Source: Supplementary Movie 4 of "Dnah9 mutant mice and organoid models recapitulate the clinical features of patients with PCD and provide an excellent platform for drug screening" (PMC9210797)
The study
DNAH9 is a heavy chain of the outer dynein arms, motors of motile cilia. The authors found DNAH9 variants in a patient, made Dnah9 knock-down (KD) mice with CRISPR/Cas9, grew airway organoids from mouse airway tissue in Matrigel, and studied cilia in both.

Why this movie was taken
It is the KD half of a pair; Supplementary Movie 3 is a wild-type organoid. Live organoids were filmed at 25 °C with a 40× objective and a high-speed camera to record ciliary beat frequency. The caption says "KO", the legend and text "KD"; no drug treatment is mentioned. One greyscale panel with no fluorescent marker; no labels or clock in the two frames seen. Captured at 200 frames per second and, per the legend, played at 5 per second; if every captured frame was kept, frames are 5 ms apart and 240 frames span about 1.2 s, but this is not confirmed. The legend gives a 100 µm scale bar, not visible in the frames seen.

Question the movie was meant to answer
What motion, if any, can be seen in an airway organoid from Dnah9 KD mice, where is it, and how fast and regular is it?

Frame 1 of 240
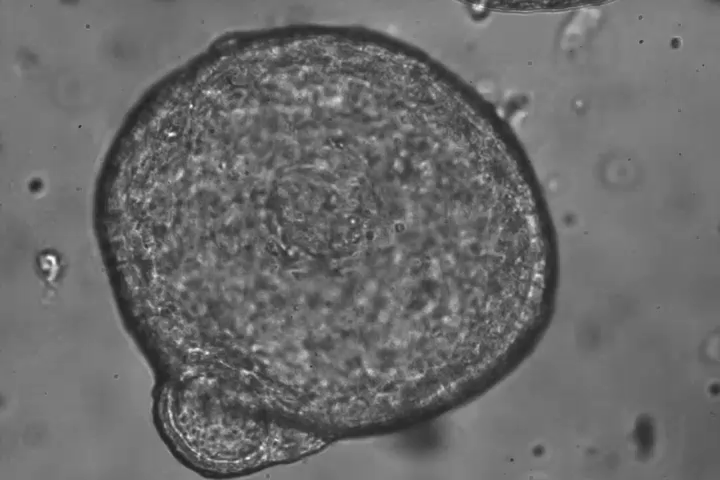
Airway epithelial cells from a Dnah9 knock-down mouse have built a closed organoid, its rim a continuous wall enclosing what is probably a fluid-filled lumen. A smaller rounded lobe with its own wall adjoins the main body; a bud or a fusing neighbour would look the same. In other airway organoids, basal cells give rise to secretory and multiciliated cells, and the cilia usually face inward, where their beating stirs fluid, mucus and shed cells. Each beat depends on dyneins that use ATP to slide neighbouring microtubule doublets; inner arms mainly shape the bend, while outer arms supply much of the power and set the frequency. In human respiratory cilia, DNAH9 works in the distal outer arms and DNAH5 along the whole length, so losing DNAH9 could leave some beating. The movie tests how much motion remains, at 25 °C, which itself slows cilia.

The organoid looks intact, with a finely granular surface over the main body. Near its centre, curved strands and small grains form a roughly circular patch, probably mucus and debris in the lumen, though folded epithelium is possible. That swirl could record past rotation, but one still cannot show it. Contrast is refractive, and no individual cilia are resolved, so beating must be inferred from later flicker or moving debris.

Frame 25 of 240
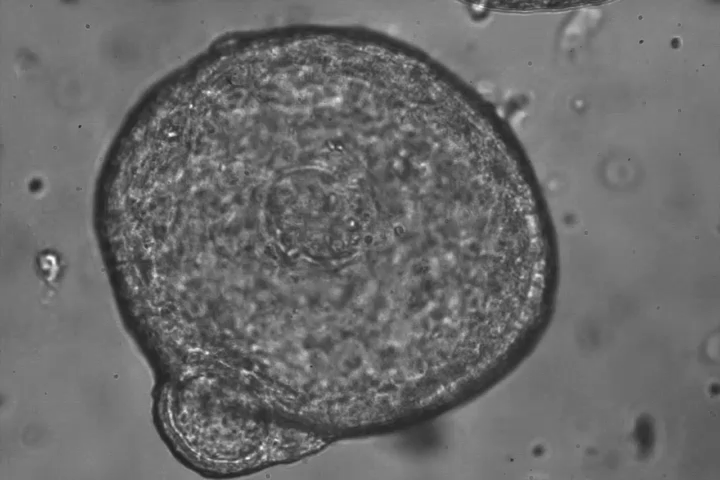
Cilia are beating in this knock-down organoid. Scattered patches of epithelium, in a broad ring between the wall and the central contents, brighten and darken about every nine frames, so each completes nearly three cycles here. If frames are 5 ms apart, that is 21 to 25 beats per second in most patches. Neighbouring debris and the outer wall do not flicker, so vibration or illumination cannot explain it. The likeliest source is bundles of cilia on multiciliated cells, although single cilia are not resolved. The motion is small and hard to see by eye, and is lost if only the first and last frames are compared.

At the centre, broken strands sharpen gradually into a smoother, nearly complete ring. The grains beside it shift together toward the lobe-bearing side by about 0.4 grain widths, probably mucus and debris carried by cilia-driven fluid. The wall keeps its position, so the whole organoid is not drifting.

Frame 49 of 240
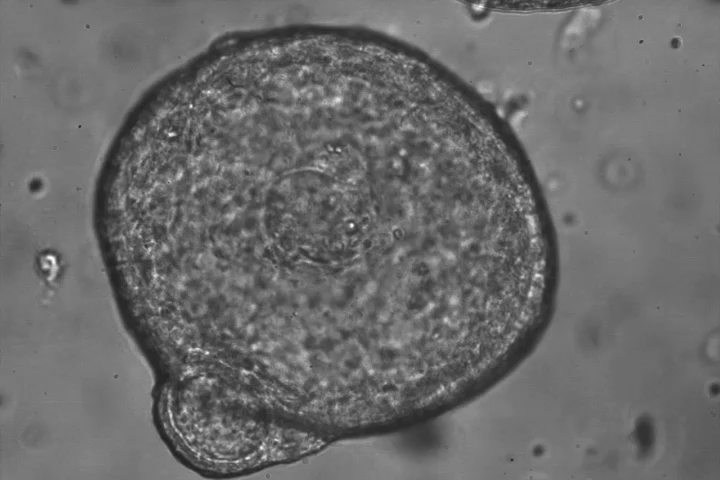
The same epithelial patches keep beating at about the same strength, again nearly three cycles over the interval. Persistent dynein-driven motion shows that this knock-down has not made the cilia generally immotile. In other work the distal arms containing DNAH9 are only part of the outer-arm set, so proximal outer arms, inner arms or leftover DNAH9 could supply the power.

The central grains move a further 0.3 to 0.4 grain widths toward the lobe-bearing side, nearly keeping their spacing. They are probably held in mucus that moves as a soft mass. The ring's lower arc breaks into short strands while its upper arc stays clear. Since only one part changes, strands passing through focus fit better than the whole ring being squeezed. The transport is smooth at the scale of single beats, as expected when many unsynchronised cilia push a viscous fluid.

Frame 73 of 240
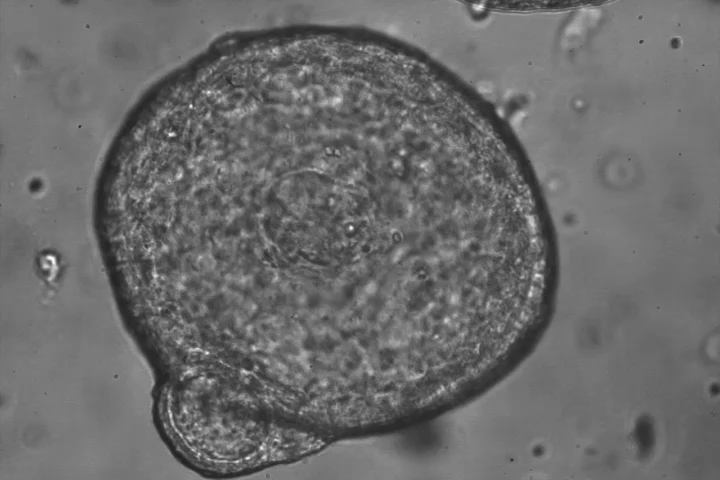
Cilia continue to beat in the peripheral patches while the central contents are carried steadily toward the lobe-bearing side. The paired grains at the ring's edge advance about 0.4 grain widths without reversing, while the bright grain between them and the ring's centre moves less. The contents are therefore not one rigid piece, but probably soft mucus shearing at different depths.

The flow also has a return path. Blurred material near the flank farther from the lobe moves the opposite way, back along the wall. A closed lumen requires such a return, so this looks like slow circulation of luminal fluid and mucus, not a fold of epithelium sliding. The beating patches are the likeliest drive, though the movie cannot show which of them push.

The ring stays open, its upper arc thinner and its lower arc still in short strands.

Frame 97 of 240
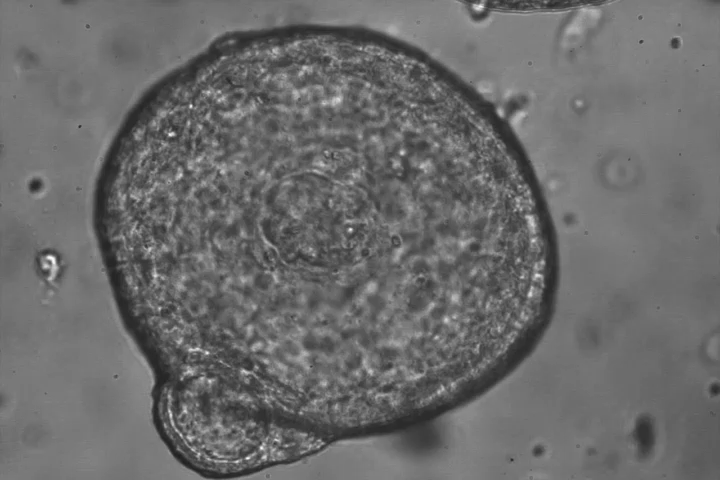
Epithelial patches still beat about once every nine frames, and the contents between them keep circulating. The paired grains at the ring's edge advance another 0.4 grain widths toward the lobe-bearing side, while the return stream on the opposite flank moves back and is now clearer. The bright grain moves only about half as far as the pair, which fits a soft gel shearing, or grains at different depths, better than one connected piece.

Short strands on the ring's side nearest the lobe gather gradually into a smooth, bright arc, and the upper arc sharpens slightly. This takes tens of frames, far longer than a beat, so it is not ciliary motion itself. It is probably mucus strands turning or moving through focus as they are carried along. The wall and lobe outline stay still.

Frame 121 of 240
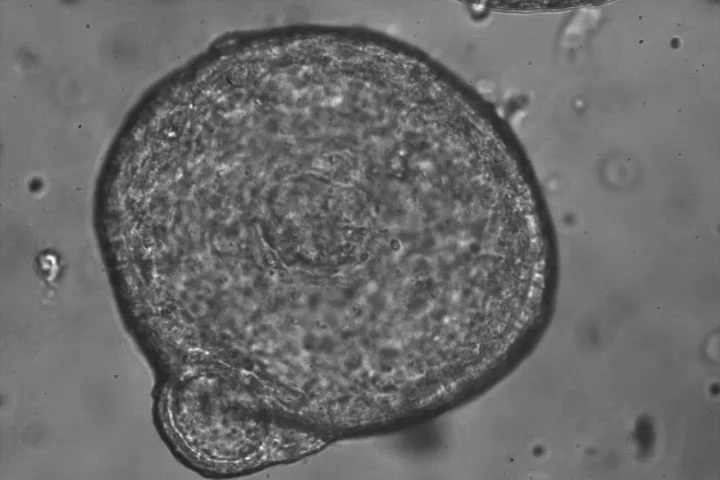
The peripheral patches beat on, each at its own pace: most run at 21 to 25 cycles per second if frames are 5 ms apart, a few nearer 18. Patches with different frequencies slip in and out of step, so their cells are not locked into one organoid-wide wave. Within a strong patch the cycle is regular, varying by roughly half a frame around eight and a half frames.

The central grains advance a further 0.4 grain widths toward the lobe-bearing side, and the return stream on the far flank continues. The grains pass mottled texture that holds its place, which favours a layer of luminal mucus and debris over a sheet of shifting cells. The ring's upper arc softens and the wavy strand nearest the lobe straightens. The bright grain dims late in the interval, probably by leaving focus, though video compression contributes.

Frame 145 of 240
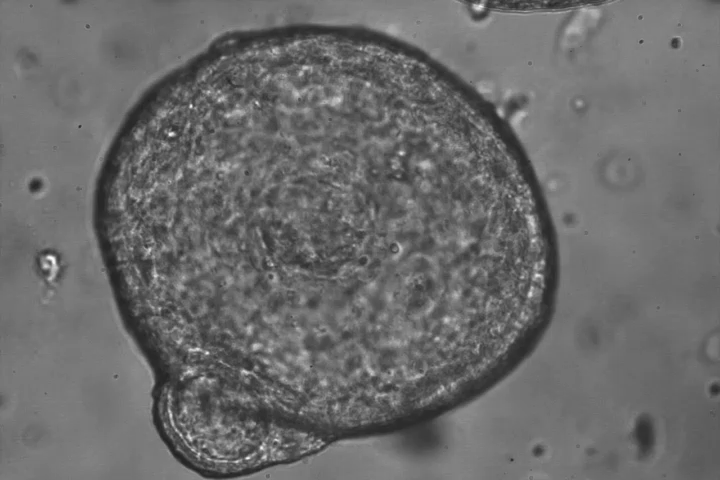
Ciliary beating and luminal circulation both continue unchanged. The dark grains at the ring's edge advance by about 0.4 grain widths, almost together and without reversing, while blurred material on the flank farther from the lobe moves the opposite way. The stream toward the lobe-bearing side extends well beyond the ring, across much of the main body, so the ring is one visible part of a broader moving mass.

The ring's upper arc thins and breaks into short strands, although the arc nearest the lobe persists. Just outside it a rounded, cell-sized outline gradually becomes clearer. It could be a shed cell trapped in mucus, or an epithelial cell beneath. Because one structure sharpens while another fades, movement through depth fits better than mucus being squeezed and released.

The lobe flickers too: a few small patches inside it beat at similar rates, although its outline holds still.

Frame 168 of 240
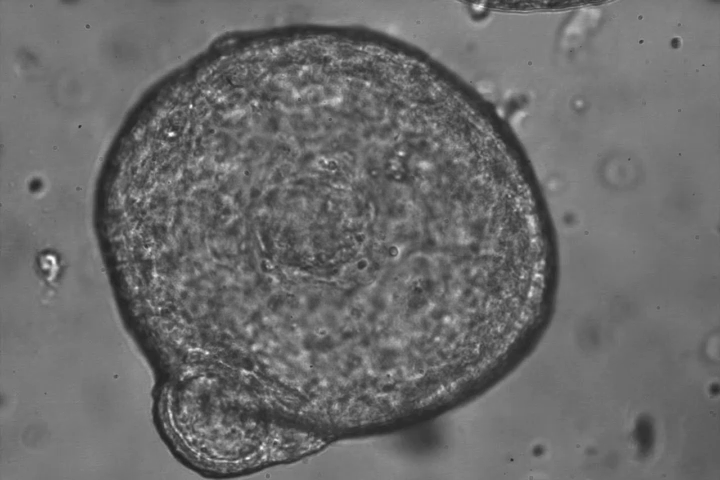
Cilia keep beating in the epithelial patches, and the mucus and debris keep moving toward the lobe-bearing side. The dark grain at the ring's edge and the one beside it advance together by about 0.4 grain widths. They are probably carried in one layer. The small granules on the ring's far side from the lobe move just as far, whereas the cluster beyond them hardly moves, so it probably lies in slower fluid or is attached.

Those far-side granules gradually sharpen, as do a row of beads and a longer bright arc on the side nearest the lobe. They are probably trapped debris or secreted droplets. The cell-sized outline beyond the ring fades again. Different structures come and go in turn, as expected if layers of mucus tilt or roll through focus while they are carried. None of these slow changes repeats at the beat frequency.

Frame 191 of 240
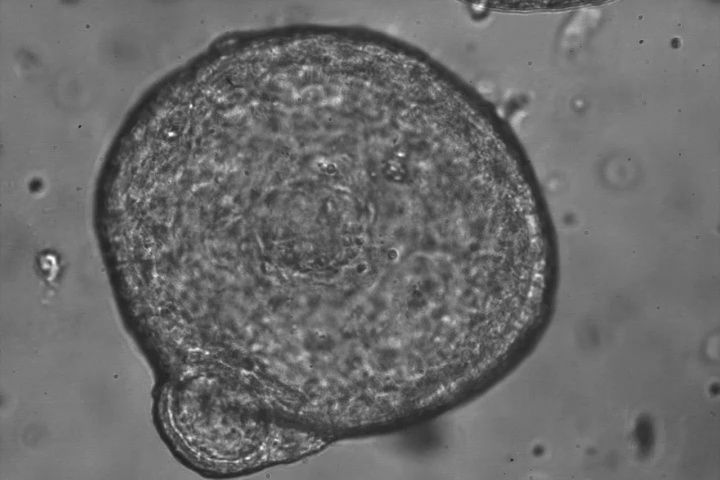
The layer of luminal mucus and debris is still being carried steadily past the epithelium. The paired dark grains at the ring's edge and the granules on its far side shift about a third of a grain width toward the lobe-bearing side, without reversal, while the cluster beyond them moves only about a quarter as far. If frames are 5 ms apart, the pair travels about three grain widths per second. Settling acts along the viewing axis and would not explain this sideways transport, nor the opposite stream on the far flank.

Beating cilia are the likeliest drive. The peripheral patches still flicker roughly every nine frames at undiminished strength, so this knock-down retains working axonemal motors. The recording cannot show whether each stroke is full or shortened, because single cilia are not resolved. The bright arc nearest the lobe gradually fades, again probably passing through focus.

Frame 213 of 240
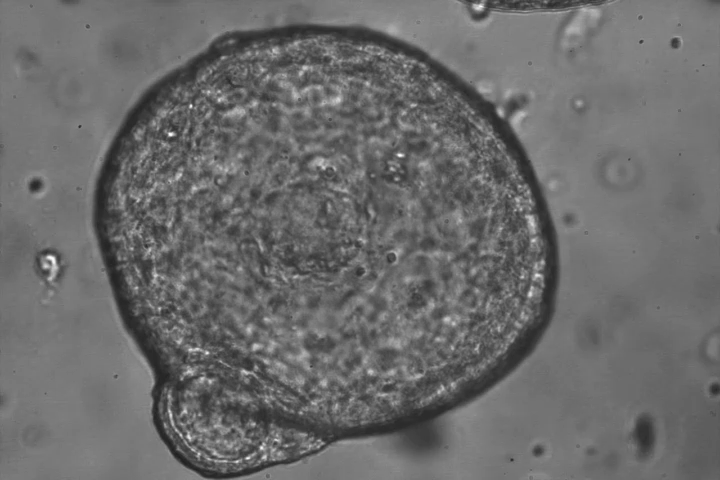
The luminal mucus and debris are still carried toward the lobe-bearing side at about the same pace. The paired dark grains and the granules on the ring's far side advance together by about a third of a grain width. The outermost cluster again lags, so it is probably attached or in a slower layer. The return stream on the flank farther from the lobe continues more weakly.

Such steady flow needs a continuing drive. In a lumen this small, viscosity should stop a leftover current within tens of milliseconds if the contents are watery, and the epithelial patches go on beating throughout. Ciliary pumping is therefore the simplest explanation, although thermal convection or a relaxing gel could add to it. The ring's beads and upper arc soften while a small hooked strand sharpens at its edge, probably material shifting through focus.

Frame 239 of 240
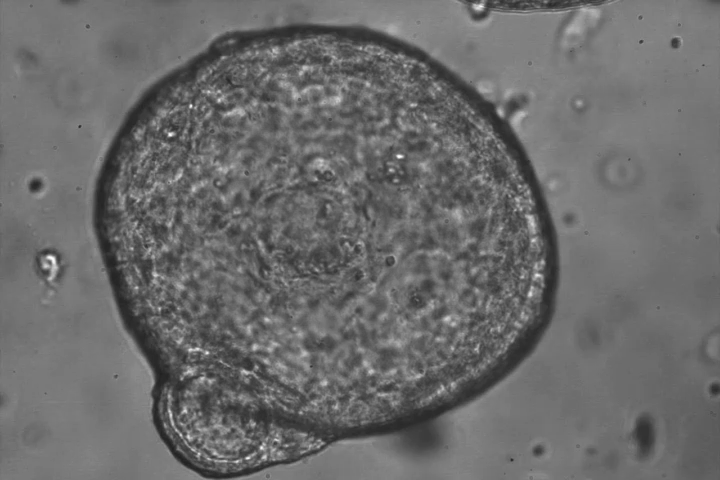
Cilia are still beating as the movie ends. The peripheral patches flicker with the same strength as at the start, so the beat shows no sign of fading over about 1.2 s. The luminal mucus and debris keep moving toward the lobe-bearing side. The paired dark grains advance by 0.3 to 0.4 grain widths without reversing, while the outermost cluster lags. The wall and lobe outline hold still.

The ring's upper arc sharpens gradually, as does the hooked strand at its edge, while a strand on the far side thins. These changes involve different parts each time and are far slower than the beat, so they probably reflect mucus moving through focus.

This knock-down organoid therefore combines regular, patchy ciliary beating with slow luminal circulation. It does not show immotile cilia, although a weaker or stiffer stroke would not be visible at this magnification.

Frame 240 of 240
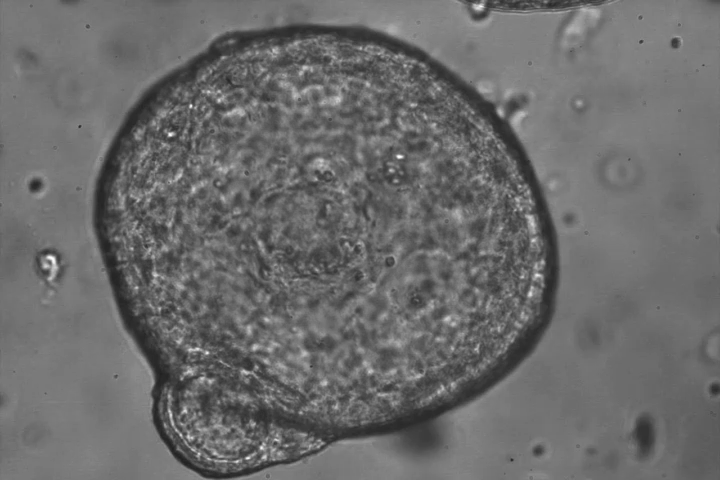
The organoid barely changes over this single frame. The wall, lobe outline and luminal grains hold their places, as expected when the mucus and debris move only about one-sixtieth of a grain width per frame.

The beating patches change slightly in brightness while the surroundings outside the organoid do not. One frame is only about a ninth of a beat, so each patch should advance by a small fraction of its stroke and the change is easily missed by eye. Some change at the organoid's centre too makes this one pair weak evidence alone. It neither adds to nor contradicts the regular beating seen across the preceding frames.

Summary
Airway epithelial cells from a Dnah9 knock-down mouse have built a closed organoid with a smaller walled lobe, and their cilia are beating. About 40 patches of epithelium, most in a broad ring between the wall and the central contents and a few in the lobe, flicker roughly every nine frames from start to end. In human respiratory cilia, DNAH9 works in the distal outer arms, so proximal outer arms, inner arms or leftover DNAH9 could power this beat.

From frame 1 to 240 (about 1.2 s if frames are 5 ms apart), grains in the central mucus and debris move steadily toward the lobe-bearing side, by 7 to 8% of the organoid's width, or about four grain widths. Blurred material on the flank farther from the lobe moves back the opposite way, so the contents circulate slowly. Cilia are the likeliest drive, but which ones push is not visible. The wall and outside debris stay put. Strands of the central ring sharpen and fade over tens of frames, probably passing through focus; this is not a beat.

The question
Answered for motion, place and rate, with a caveat on absolute time. Beating is seen in the epithelial patches, mostly at 21 to 25 cycles per second, with a few near 18, if the file keeps every frame of a 200-per-second recording. Strong patches are regular, varying by about half a frame per cycle, but patches are not all locked together. Grains travel three to four grain widths per second without reversing.

This is faster than unstimulated mouse trachea elsewhere, 8.9 Hz at 30 °C, though ATP raised that to 23.3 Hz (PMC2654158). The frame interval should therefore be confirmed. The wild-type organoid also flickers in patches, more variably (mostly 17 to 40 cycles per second, partly perhaps overtones), and its contents move at a similar pace. This pair therefore does not show slower beating in the knock-down. By contrast, the study's nasal movie of knock-down cilia shows only weak motion near 4 cycles per second, against about 7 to 19 in wild type. One organoid of each kind cannot establish an effect of DNAH9 loss. Beat shape is unresolved.

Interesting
First, beating persists at a high, narrow range of frequencies in a knock-down. The knock-down may be incomplete in these cells, or loss of distal arms may spoil the bend more than the rate. I am confident of the beating, unsure of the reason. Staining these organoids for DNAH9 and filming single cilia in profile would separate the two.

Second, the contents circulate without moving as one rigid piece. The inner dark grain goes slightly farther than its partner, tilting the pair by roughly ten degrees, the outermost cluster lags, and a return stream runs along one flank. I am fairly sure of the forward motion, moderately sure of the return. Beads tracked at several depths, before and after a dynein inhibitor, would test whether cilia drive it.

Third, the lobe has beating patches but almost no net transport. Its contents may be firmer, its cilia too few or poorly aligned, or its lumen separate. Dye injection would test lumen connection; acetylated-tubulin staining would map cilia.

